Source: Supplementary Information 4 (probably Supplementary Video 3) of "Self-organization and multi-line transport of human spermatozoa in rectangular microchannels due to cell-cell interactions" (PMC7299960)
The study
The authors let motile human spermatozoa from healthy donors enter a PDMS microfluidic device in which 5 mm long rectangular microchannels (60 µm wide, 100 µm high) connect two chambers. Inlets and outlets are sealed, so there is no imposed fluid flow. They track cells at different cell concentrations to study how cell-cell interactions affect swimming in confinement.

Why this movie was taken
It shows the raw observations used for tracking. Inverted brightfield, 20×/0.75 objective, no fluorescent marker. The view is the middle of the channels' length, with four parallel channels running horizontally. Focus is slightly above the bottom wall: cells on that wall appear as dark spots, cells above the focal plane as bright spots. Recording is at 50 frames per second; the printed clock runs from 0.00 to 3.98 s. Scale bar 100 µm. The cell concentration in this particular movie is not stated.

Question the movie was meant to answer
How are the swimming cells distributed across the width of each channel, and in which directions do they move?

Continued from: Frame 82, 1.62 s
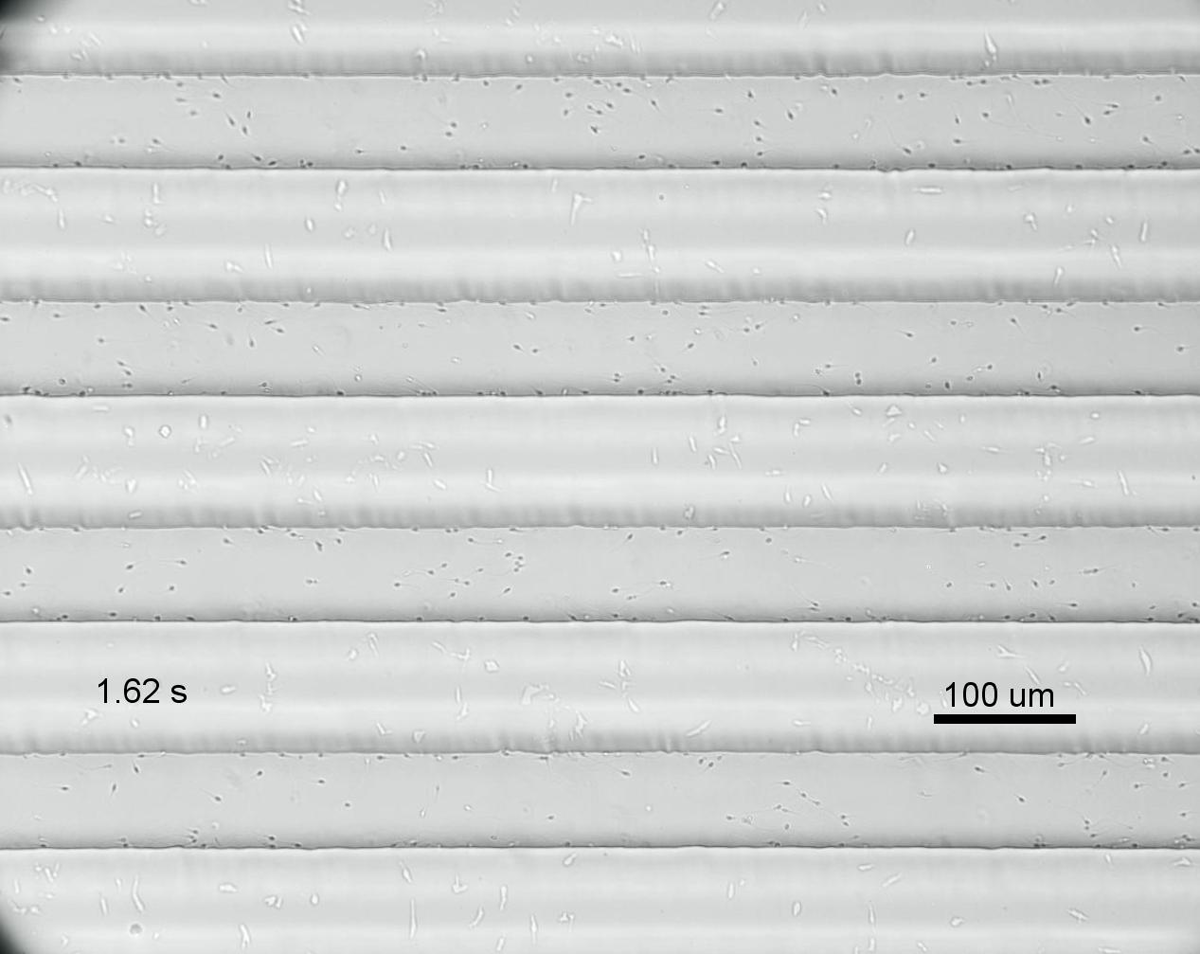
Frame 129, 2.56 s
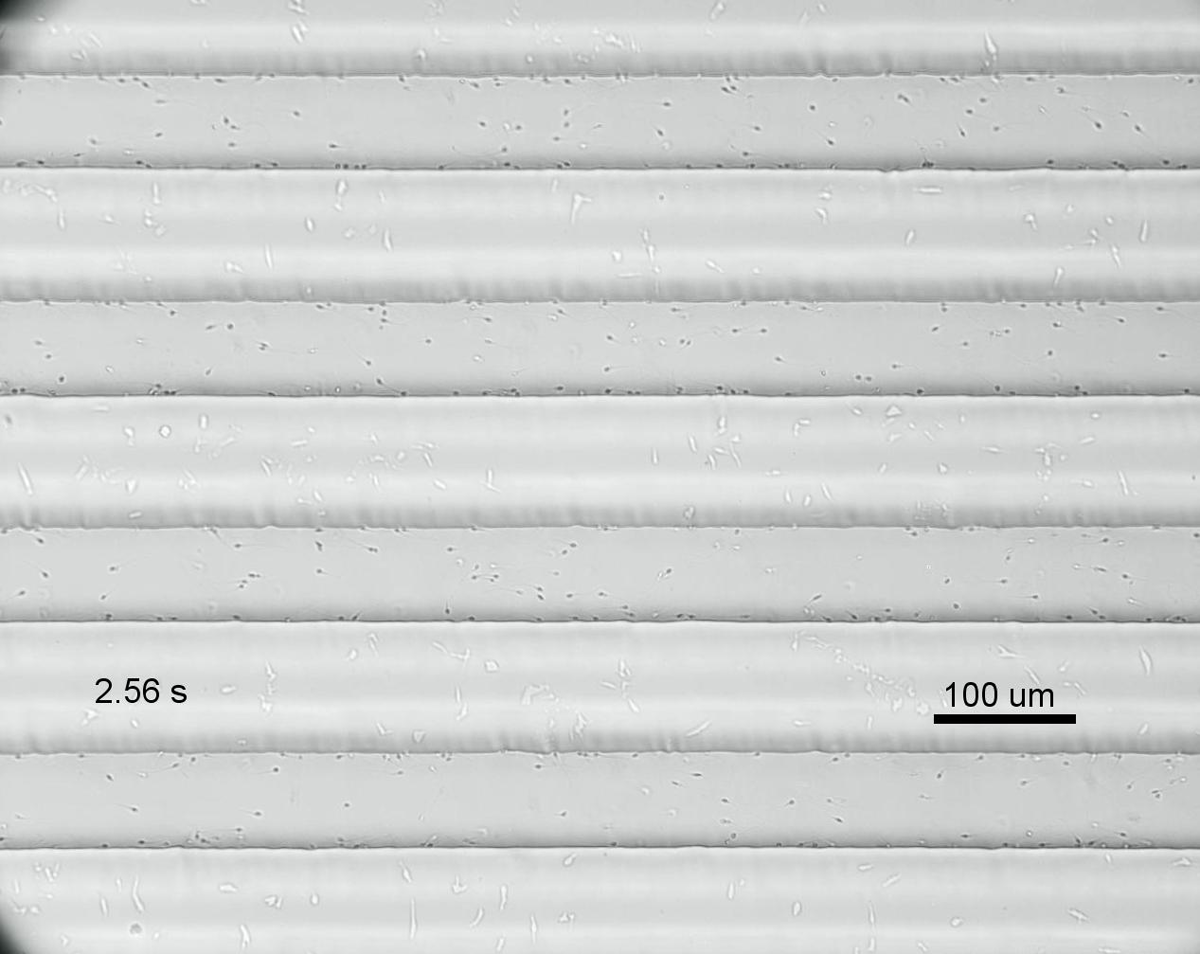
Oblique swimming carries sperm from the channel interior to the side wall, now seen clearly. In one channel, a sperm swims steeply toward a side wall, its head closing from about 17 to 7 µm away in roughly 0.3 s, about 30 µm/s. About 60 µm along the same wall, another slants in from roughly 6 to 2 µm. This strengthens the earlier evidence for recruitment, although neither is yet clearly seen turning to follow the wall.

The flagellum probably keeps driving each head against the PDMS until contact and hydrodynamic forces rotate the cell. In other work, the flagellum's beat envelope, wider than the head, tilts the body so that it keeps pressing into the wall.

Across the PDMS, another sperm lies about 9 µm from its wall, head angled toward it and tail trailing inward, suggesting approach. The familiar wall-followers cannot be matched securely. Both walls and the interior remain occupied, so local arrivals have produced no obvious net shift; departures may offset them, but this interval does not establish that.

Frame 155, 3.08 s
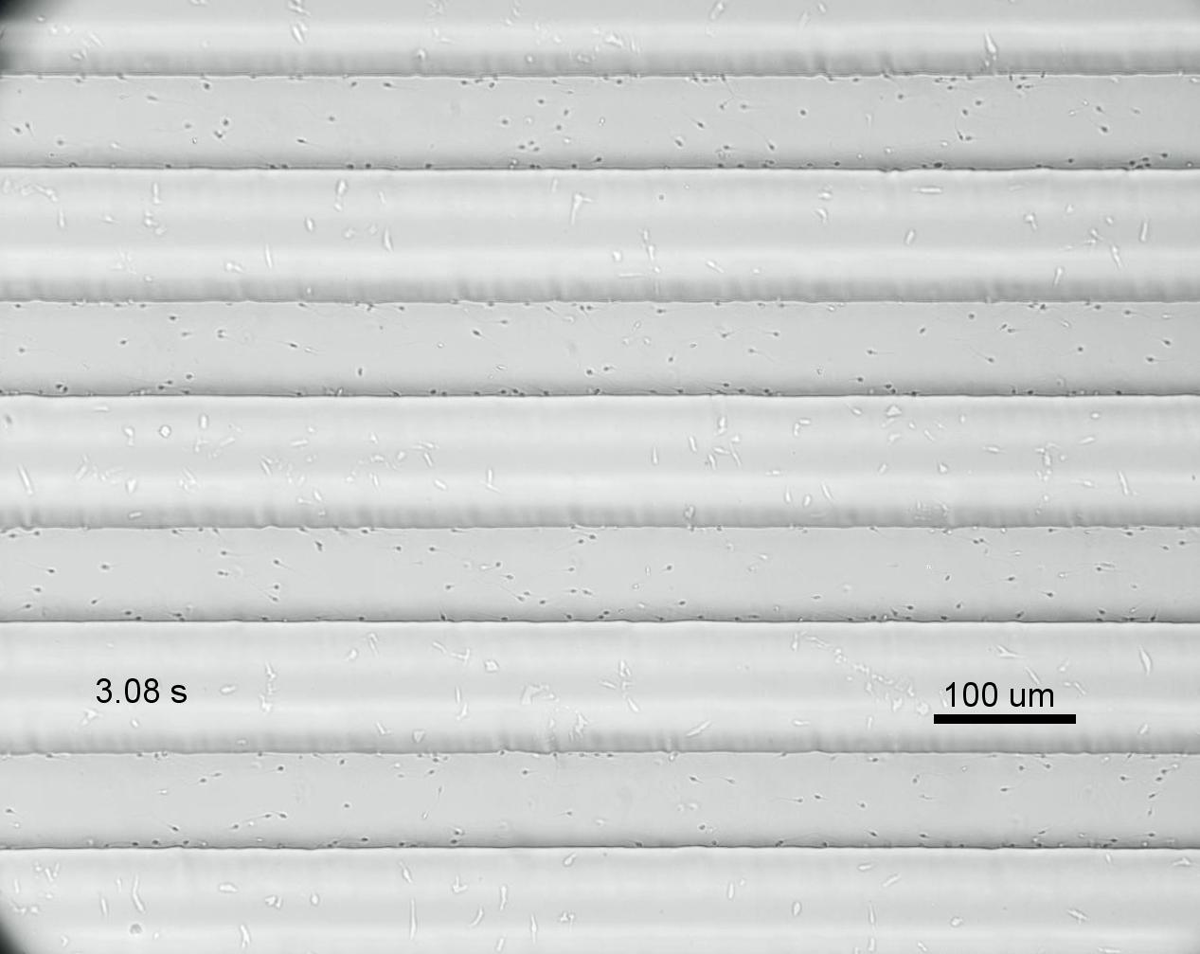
The side wall captures arriving sperm, but how quickly they turn depends on how they hit it. The steep approacher reaches the PDMS, stops with its head about 2 µm from it, and stays there for roughly 0.4 s, its tail swinging in the interior behind it. Its flagellum still beats, so its thrust is probably directed into the wall with too little sideways component to rotate it. The shallower arrival instead turns within a few strokes and follows the wall for about 25 µm at roughly 50 µm/s. On the way it passes an opposing wall cell within a few micrometres, and its head is paler afterwards; neither reverses. Approach, turning and wall-following are thus seen in one cell.

Opposing sperm also pass in a channel interior and keep going. Two swim one way by about 23 µm, nearly overlapping at one moment, while a third travels about 22 µm the other way (roughly 40-45 µm/s). This third cell carries a second dark spot fixed about 4 µm behind its head, probably retained cytoplasm on its midpiece. The closest opposing heads come to about 6 µm; tail contact is unresolved.

Both walls and the interior stay occupied with no clear net shift. Wall cells still mostly keep the wall on their right as displayed, except along one wall, where the opposite heading now leads.

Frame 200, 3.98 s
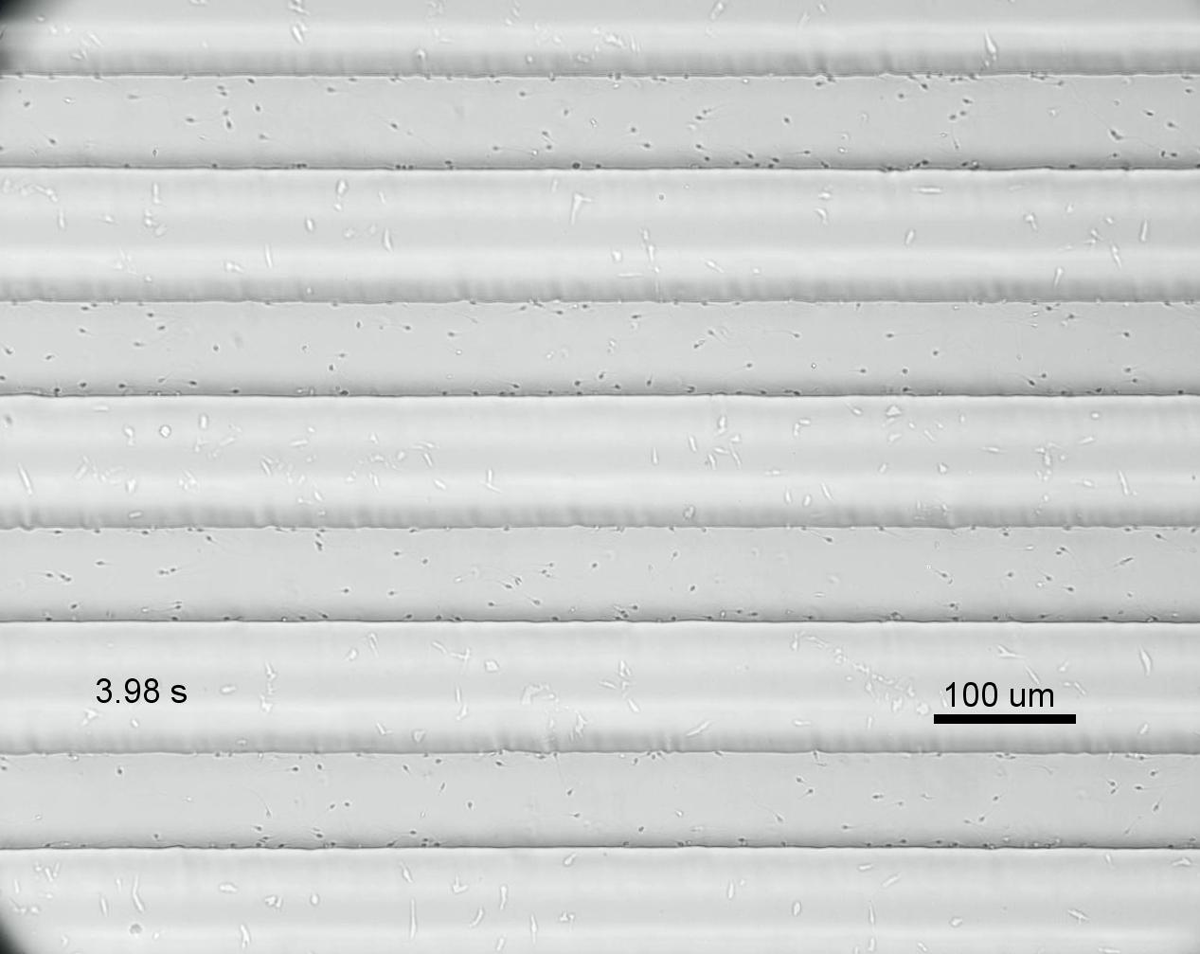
Steady propulsion in opposite directions keeps the sperm mixed within a channel while individuals come and go along its walls. The sperm that had been pinned head-first against the PDMS stays there for about 0.9 s in all, then slides roughly 8-10 µm along the wall with its tail slanting behind it. Its turn is therefore under way, in the heading most cells take on that wall. A pale neighbour passes within a few micrometres as it moves off, so a push from that cell is possible but unproven.

In the same channel, one sperm slants in from about 11 to 3 µm from that wall over the last 0.4 s, and another closes from about 18 to 9 µm on the opposite wall. Between them, one interior cell swims about 22 µm along the channel and another about 19 µm the opposite way, near 50 µm/s.

Both walls and the interior remain occupied throughout the 4 s, and roughly half of the moving heads still lie within 6 µm of a side wall. Nearly three quarters of the moving wall cells keep the wall on their right as displayed, although one wall of the eight shows a weak reversed bias. Local turnover with no net shift fits a roughly steady distribution, although balanced arrivals and departures have not been measured.

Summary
Human sperm spread through sealed microchannels under their own power: dynein-driven flagellar bending pushes each head forward, and side walls steer cells that come close. Throughout, roughly half of the moving heads lie within 6 µm of a side wall, a strip less than a fifth of the width; the rest occupy the interior. Most wall cells average about 15-50 µm/s. From the first 0.10 s, about three quarters of them keep the wall on their right as displayed, so the two walls of a channel mostly carry opposite streams.

Encounters and turnover shape this traffic. At 0.40 s a fast sperm swings inward to pass a slower wall-follower. By 1.62 s two cells with the wall on their left have moved off it as oncoming wall-huggers reached them. Between 2.56 and 3.08 s one sperm slants in, turns and follows its wall, while another hits steeply, stays pinned for about 0.9 s and then slides away along the wall by 3.98 s. Interior groups disperse, and opposing cells pass without reversing. There is no net redistribution in 4 s.

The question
The movie answers this largely. Sperm are concentrated along both side walls, with a sparser, persistent interior population (0.00-3.98 s). Wall cells swim parallel to the wall in both directions, but unequally: at 0.00, 1.06, 2.56 and 3.98 s, roughly 73-76% have the wall on their right as displayed. This holds at all eight walls at first; one wall later reverses weakly (from 2.56 s). Opposite streams along facing walls exclude simple flow. Interior cells travel both ways in nearly equal numbers, and some swim obliquely toward a wall (2.56, 3.98 s) or away from it (1.62 s).

Focus near the floor under-represents higher cells, pale heads may be higher or merely rotated, and the image may be mirrored, so the true hand is uncertain. One unstated concentration cannot show how cell-cell interactions alter these patterns.

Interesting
1. Wall traffic is handed. I am confident of the bias, less so of its cause. Human sperm heads roll in one conserved direction (PMC10729817), so a chiral swimmer in a floor-wall corner could be pressed into one wall and away from the other. In a sparser recording from the same study about nine in ten wall cells follow the same rule; in the sparsest, about 20 wall cells show no clear bias. Imaging floor and ceiling corners at several dilutions would separate rolling from crowding: a cell-intrinsic cause predicts opposite hands at floor and ceiling.

2. Encounters may enforce that rule. In 67 followed cell histories at wall encounters, the cell with the wall on its left ended more than 2 µm farther out in 14 of 32 cases, against 4 of 35 for the other; away from encounters it is under a tenth. Confidence is moderate: the sample is small and contact is unresolved. Two-plane imaging with tail tracing could show whether tails or heads push the cells apart.

3. Steep arrivals can stall. One sperm pushed head-on for about 0.9 s, while a shallow arrival turned within a few strokes. Confidence in these two cells is high, in a general rule low. Turning delay measured against incidence angle over many arrivals would test it.

